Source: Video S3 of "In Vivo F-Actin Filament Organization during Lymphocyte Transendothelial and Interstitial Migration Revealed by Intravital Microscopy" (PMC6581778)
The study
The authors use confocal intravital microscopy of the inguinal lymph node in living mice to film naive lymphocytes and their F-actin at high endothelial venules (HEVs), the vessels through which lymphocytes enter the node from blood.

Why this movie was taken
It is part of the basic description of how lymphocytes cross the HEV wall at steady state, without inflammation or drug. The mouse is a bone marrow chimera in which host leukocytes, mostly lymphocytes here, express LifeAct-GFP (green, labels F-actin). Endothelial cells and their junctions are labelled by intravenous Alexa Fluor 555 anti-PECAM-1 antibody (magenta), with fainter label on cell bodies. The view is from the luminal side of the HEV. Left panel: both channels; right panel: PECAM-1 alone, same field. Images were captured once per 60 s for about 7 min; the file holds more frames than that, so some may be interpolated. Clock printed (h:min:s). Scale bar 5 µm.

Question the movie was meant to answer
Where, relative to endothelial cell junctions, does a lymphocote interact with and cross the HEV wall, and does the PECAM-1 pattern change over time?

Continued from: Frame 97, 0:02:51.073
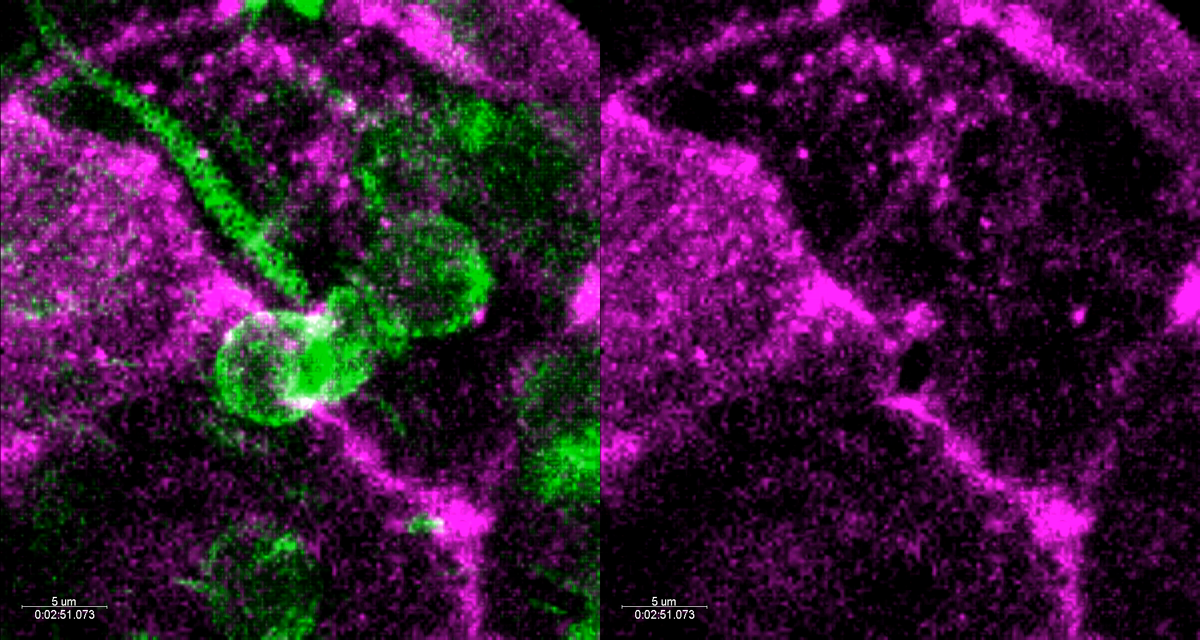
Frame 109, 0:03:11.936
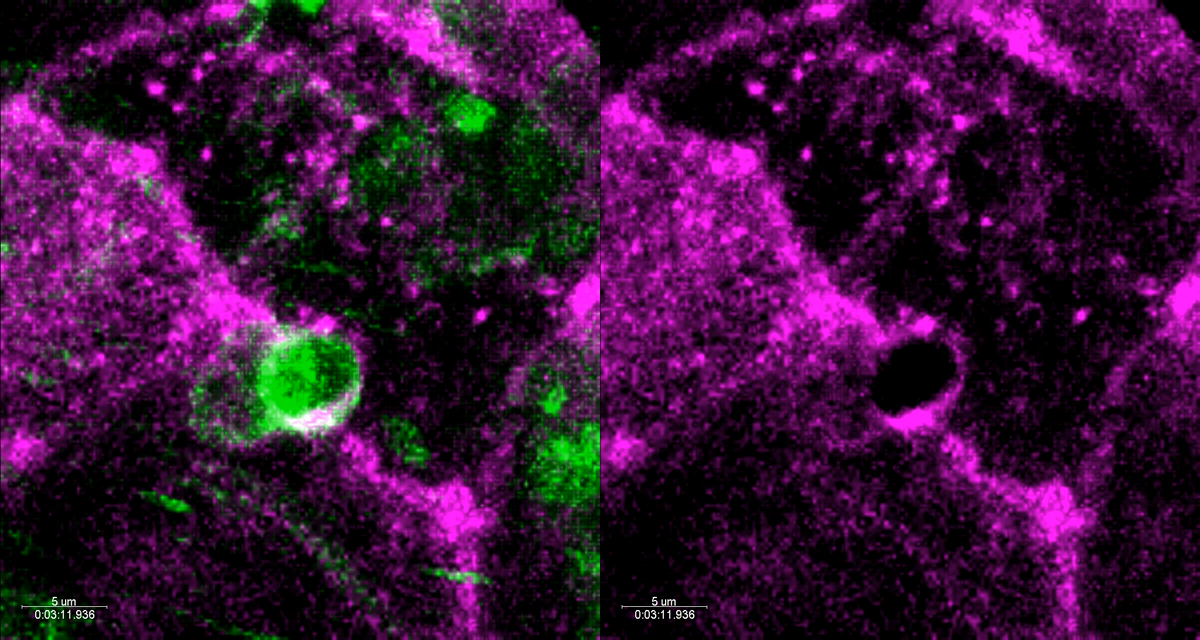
The endothelial pore has widened to about 3 by 5 µm inside its rim, and a lymphocyte body now fills it, strengthening the case for crossing at the border. PECAM-1 rims the opening, with a thick crescent on one side and a thinner arc bulging into the neighbouring endothelial cell. The junction is probably being stretched and pushed aside around the passing cell rather than dissolved, since the border beyond the pore and the bright three-way corner remain intact.

The cell's dense F-actin fills one side of the pore, while a dimmer region opposite may be its nucleus. The larger lobe outside the pore has faded to a thin F-actin shell. A rotated volume view of this same moment in the paper's companion movie shows the dense body bulging toward the blood, while the thin lobe appears to lie nearer the tissue face. That favours a lymphocyte entering the node with its thin part already beneath the endothelium, although one moment cannot exclude movement the other way.

The smaller lobe, third lymphocyte and elongated F-actin profile have gone from their former positions. The pore enlarged without that profile persisting, so a lasting role in the crossing is unlikely.

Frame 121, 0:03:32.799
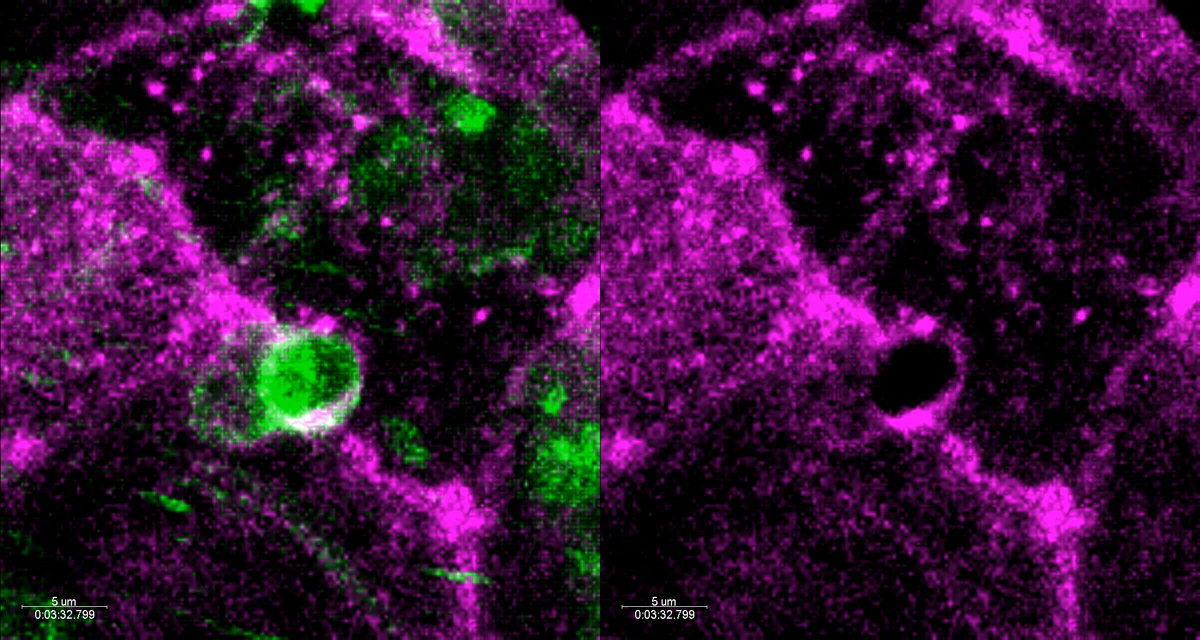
The lymphocyte and the pore show no resolvable change over these 21 seconds. The pore rim, the F-actin pattern and the PECAM-1 grain all match, so this is almost certainly one held capture and gives no evidence that the cell has stalled or that the pore has stabilised.

The held view does separate the cell's two parts. Speckled PECAM-1 across the thin-shelled lobe is not only present but about twice as strong as at the same place before the lobe faded, whereas the label is absent where the F-actin-dense body sits. The body therefore occupies the opening itself, while the lobe is probably tucked beneath a sheet of endothelial membrane, as expected for a cell caught partway through.

The thick PECAM-1 crescent overlaps cortical F-actin, suggesting close contact between the lymphocyte and the displaced border. Some of that label, and of the extra speckle over the lobe, could be PECAM-1 on the lymphocyte, since naive lymphocytes can carry it, but the lobe's much weaker rim favours a mainly endothelial source for the crescent.

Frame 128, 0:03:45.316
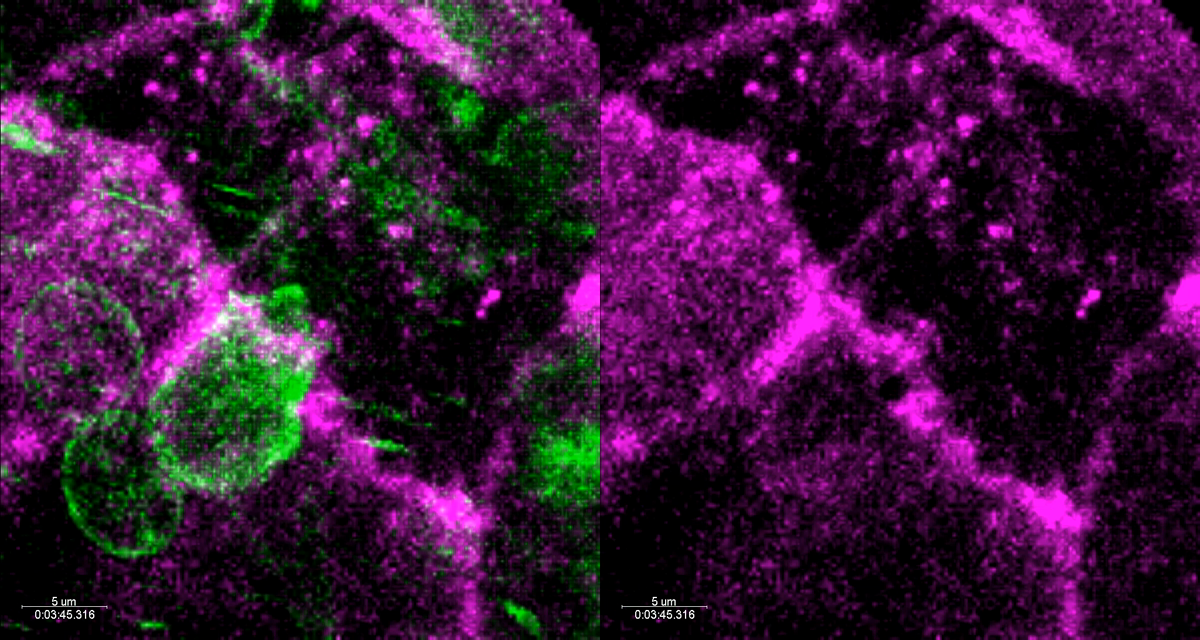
The endothelial border has nearly resealed as the lymphocyte shifted out of the pore, within the roughly 33 s between captures. PECAM-1 has drawn back to the original border line, leaving a dark hole only about 1 µm wide between two bright patches. This speed favours displaced junctional membrane closing back over rebuilding of a lost junction.

The lymphocyte, probably the same one, is now about 9 µm long and lies mostly on the side once occupied by the thin-shelled lobe. If that lobe was already on the tissue side, most of the cell has now followed it beneath the endothelium, so entry is more likely than withdrawal. The speckled PECAM-1 across the cell fits endothelial membrane covering it, though lymphocyte PECAM-1 could add to this. My suggestion that the lobe was emptying into the pore now looks wrong as a lasting direction. Dense F-actin still plugs the remaining hole, perhaps as a contracting rear being pulled through.

A small F-actin-rich lobe across the border joins this body without a visible break, so it is probably part of the same cell. Two newly visible lymphocytes nearby have thin, even F-actin shells, suggesting weak polarity.

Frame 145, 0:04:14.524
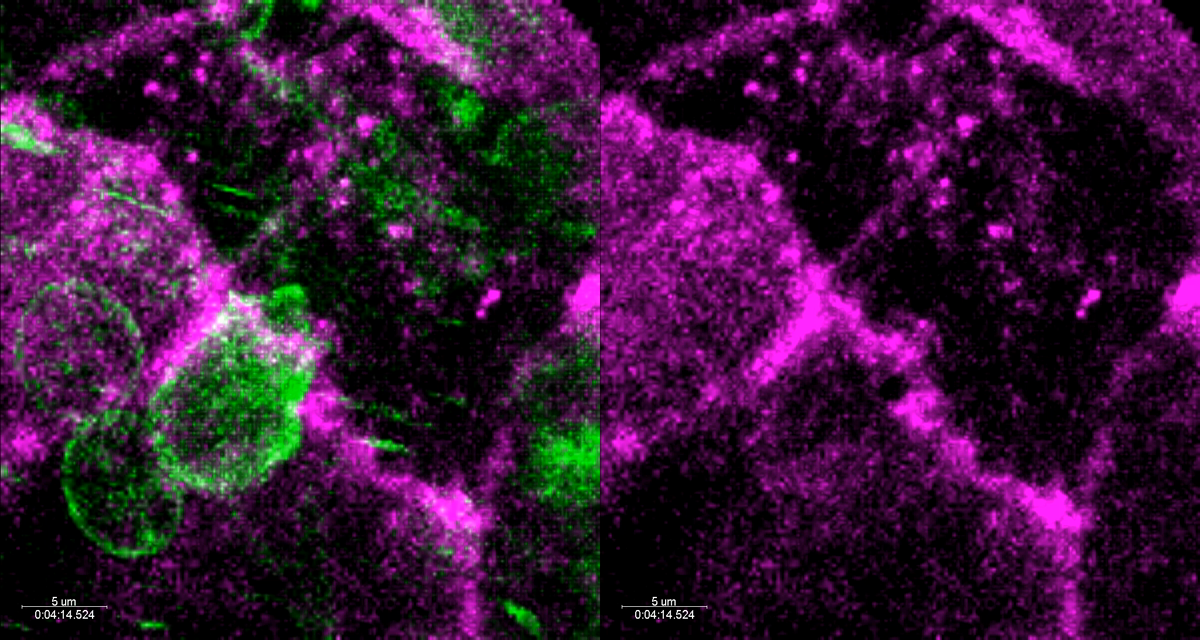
The lymphocytes and the HEV wall show no resolvable change over these 29 seconds. The residual hole, the F-actin pattern and the PECAM-1 grain all match, so this is almost certainly one held capture. It cannot show whether the hole stays open or the cell has paused.

The held view does sharpen the geometry. The hole lies about 7 µm from one three-cell corner and 12 µm from the next, and no third border visibly reaches it, so the passage was probably between two endothelial cells. At about 1 µm, the hole is too narrow to hold the nucleus, so most of the cell body must lie to one side of it, with at most a thin process inside.

The dense F-actin runs about 3 µm along the border, well past the hole. My "plug" was therefore too narrow: only part of this actin coincides with the hole, and the rest is probably cortex pressed against the junction. That still fits a contracting rear, but does not establish one.

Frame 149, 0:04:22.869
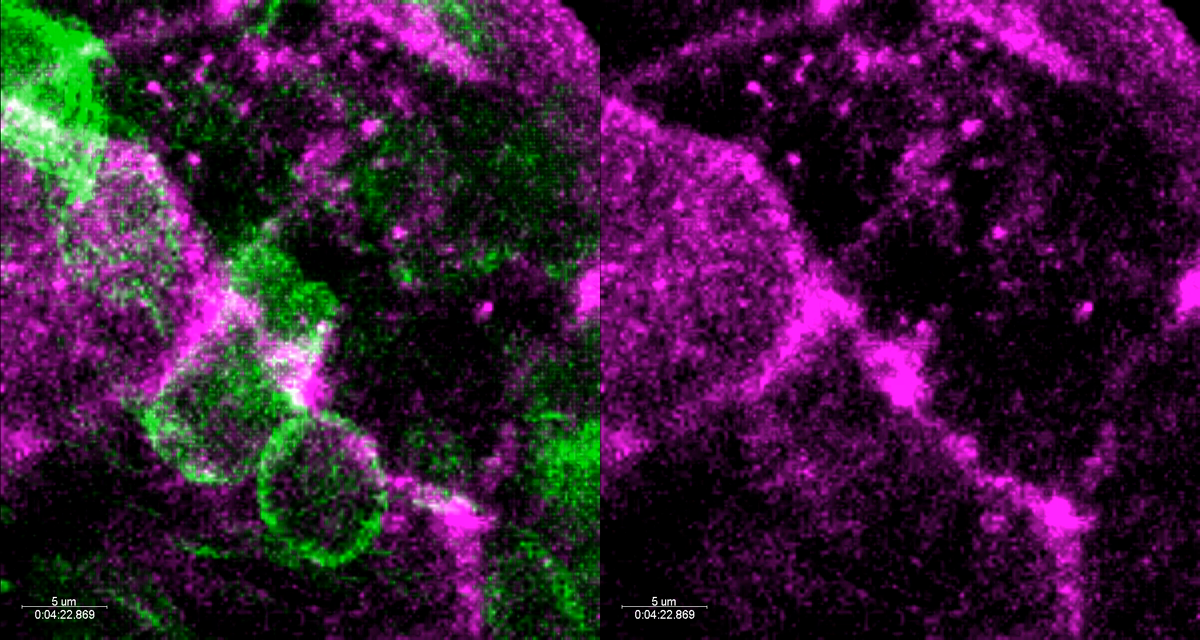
The endothelial border has now closed over the residual hole: a compact PECAM-1 patch, about 2.5 by 4 µm, fills its place. This is a new capture, so closure took at most about 38 s. The concentrated PECAM-1 fits displaced junctional membrane being gathered back together, though some label could come from membrane folded in depth. A thin, weakly labelled stretch remains between this patch and the nearby three-cell corner, but no dark pore is resolved.

Across the border, the small F-actin-rich lobe has grown to about 6 µm long. F-actin runs from it through to the rounded end on the original side, so together they look like one stretched lymphocyte about 13–14 µm long. The F-actin crosses the closed border several micrometres wide, far wider than the weak PECAM-1 stretch. The lymphocyte is therefore probably crawling beneath the border after crossing rather than squeezing through a second opening. Two overlapping cells remain possible.

A ring-shaped lymphocyte now abuts the border just beyond the patch, and a large F-actin-rich cell overlies it farther along, so traffic continues.

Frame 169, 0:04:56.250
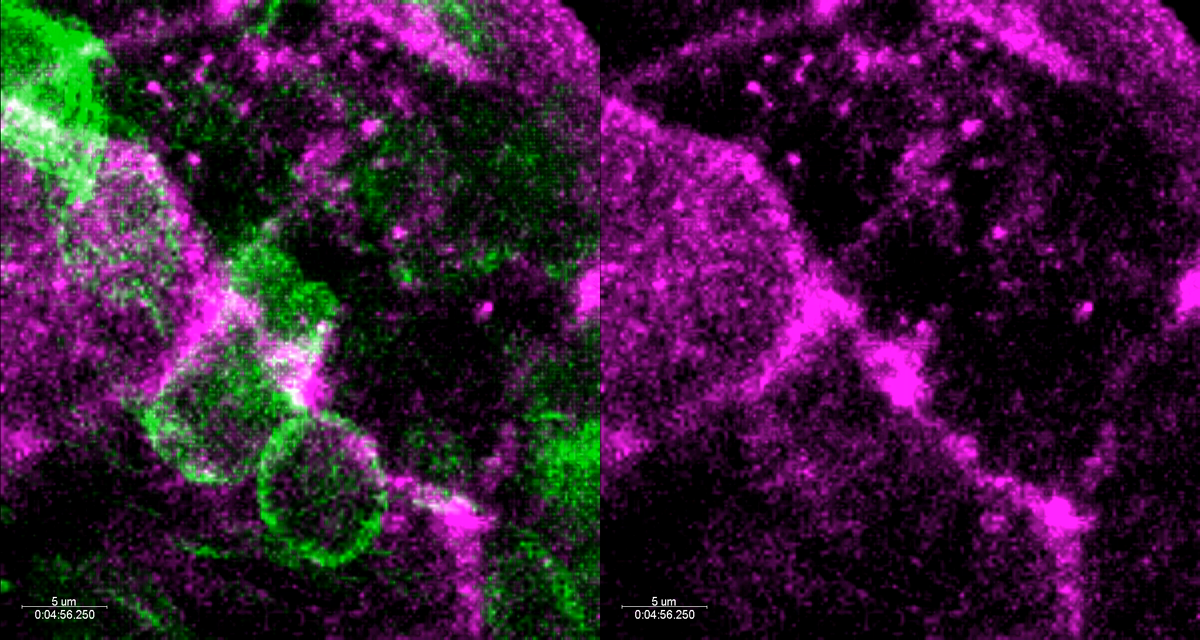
The lymphocytes and the HEV wall show no resolvable change over these 33 seconds. Cell outlines, the compact PECAM-1 patch and the signal grain all match, so this is almost certainly one held capture. It cannot show that the closed border is stable or that the cells have stopped.

The held view does refine the stretched lymphocyte. Diffuse F-actin fills the junction-facing half of its body on the original side, crosses under the thin PECAM-1 stretch and part of the patch, and continues into the lobe beyond. The link is broad rather than a narrow bridge, and PECAM-1 lies across it. This supports one cell passing beneath a closed border over a cell caught in a pore, though a second cell pressed against the first cannot be excluded.

A short PECAM-1 prong runs from the patch along the lobe's flank, perhaps endothelial membrane still folded around it. The ring-shaped lymphocyte abuts an unbroken border, with endothelial speckle persisting across it, so it shows contact but no second pore.

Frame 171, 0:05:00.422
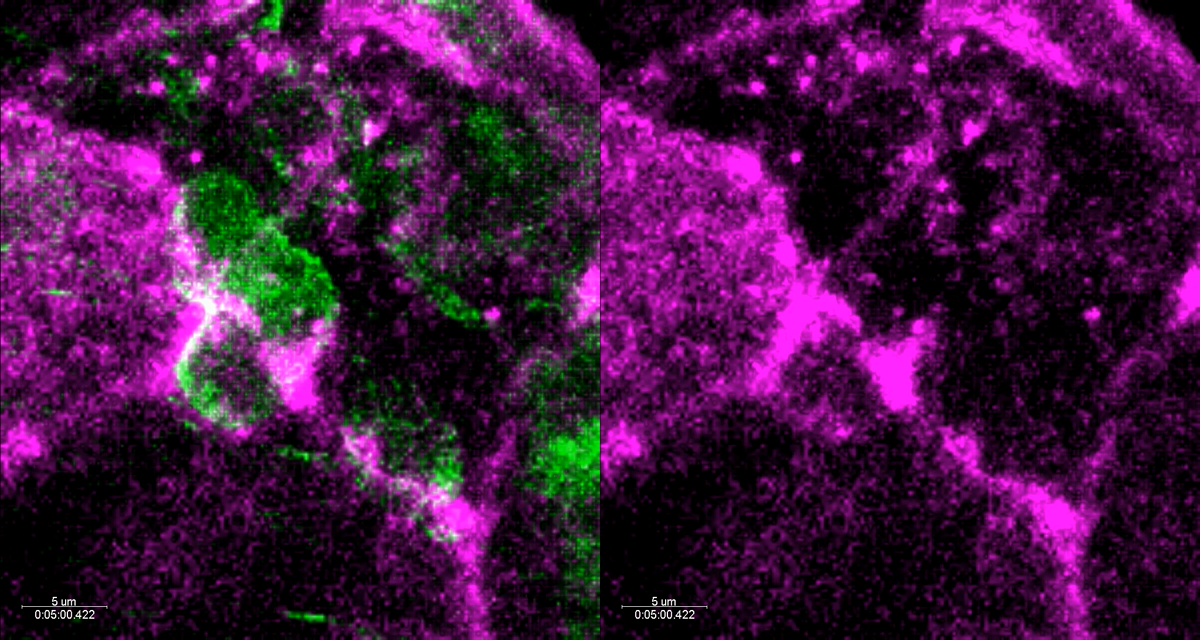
The stretched lymphocyte at the border has shifted its bulk to the far side over the roughly 38 s since the last capture. The part on the original side has shrunk from about 8 to 6 µm and its interior has dimmed, while F-actin across the border has extended from about 6 to 12 µm as two lobes. The parts share an unbroken F-actin outline, bent around the nearby three-cell corner, so one cell remains the likeliest reading. PECAM-1 stays bright at the corner and patch and only slightly weaker between them. With no pore to take a lymphocyte body, the cell is probably crawling beneath the border. In lymph node HEVs, lymphocytes do crawl in a narrow channel beneath the endothelium after crossing it (PMC9715433).

The waist between the lobes lies on a faint PECAM-1 band, so the far body may pass under another endothelial border. Dense F-actin overlaps PECAM-1 at the corner, perhaps through contraction or tight contact.

The ring-shaped lymphocyte and the large cell farther along have gone, weakening any idea that their contacts led to lasting arrest. Another lymphocyte now overlies the border near the farther corner, without a resolved pore.

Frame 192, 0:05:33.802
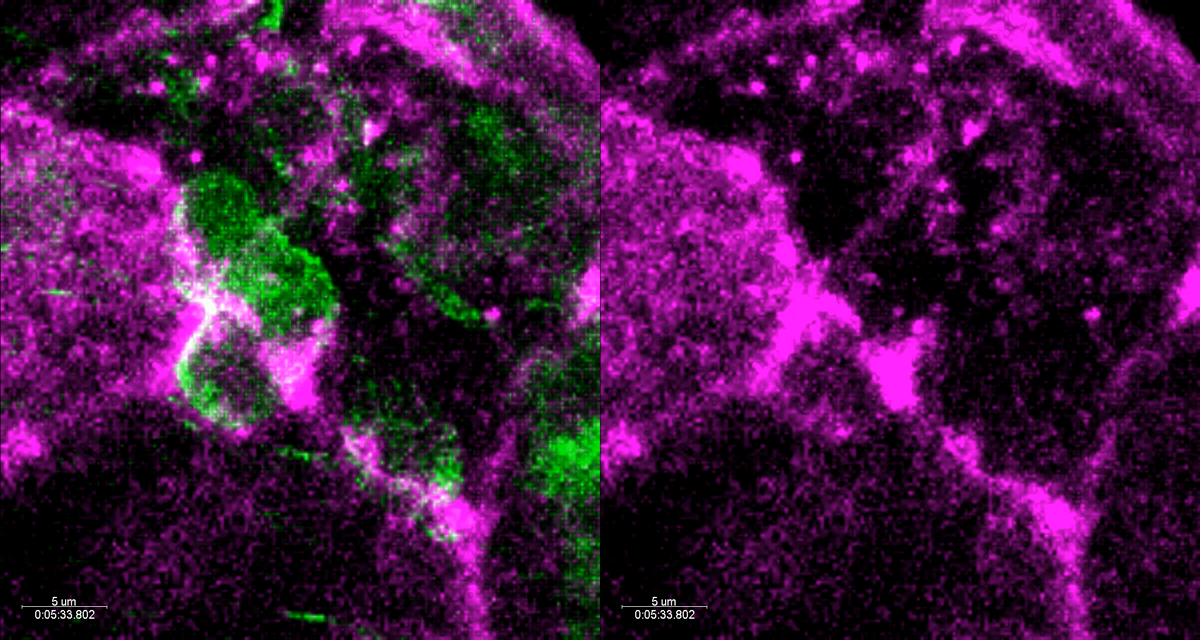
The lymphocytes and the HEV wall show no resolvable change over these 33 seconds. Cell outlines, the PECAM-1 patch and the signal grain all match, so this is almost certainly one held capture and gives no evidence that the lymphocyte has stalled or that the border is sealed.

The held view does refine how the two sides connect. F-actin is densest along the smaller part's rim at the three-cell corner, and from there runs almost unbroken to the lobes across the border. PECAM-1 stays bright over this connection, and the weak stretch beside the patch is under 1 µm wide. A passage through the wall would have to hide in that stretch, whereas a cell bending beneath the corner needs no opening at all. Two cells pressed against the same corner could still look alike.

PECAM-1 also arches over the smaller part, with a faint rim on its far side, and the label across it is two to three times stronger than before the crossing began. That fits endothelial membrane draped over a lymphocyte beneath it, though PECAM-1 on the lymphocyte could contribute.

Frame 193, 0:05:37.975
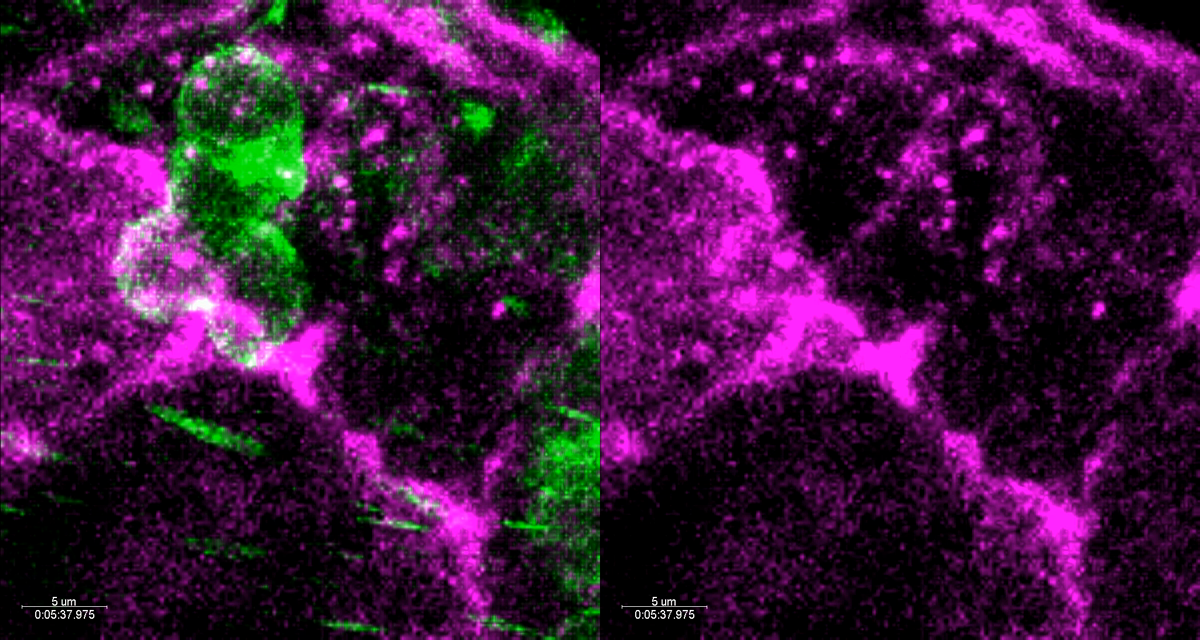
The lymphocyte that has been bending past the three-cell corner is drawing its last part away from the original side, and a second lymphocyte has joined it. In this new capture, about 38 s after the last, the part on the original side has shrunk from about 6 to 4 µm, and its F-actin runs on into the material at the corner. Beside it, a shell about 6 µm wide underlies or overlies the brightly labelled endothelial cell and carries extra PECAM-1. This shell meets the corner F-actin without a clear gap, so it is probably a new lobe of the same cell, moving beneath that endothelial cell, although it could be a separate one.

The far-side F-actin now spans about 18 µm, too much for one naive lymphocyte. A crisp rounded outline with a dense band at its near end stands at its far end and is probably the second cell, polarised and touching the first.

The compact PECAM-1 patch now reaches toward the corner and bridges the weak stretch, so the border looks closed while F-actin still lies across it. That again favours passage beneath the border over passage through it. The lymphocyte near the farther corner has largely gone, leaving that junction intact.

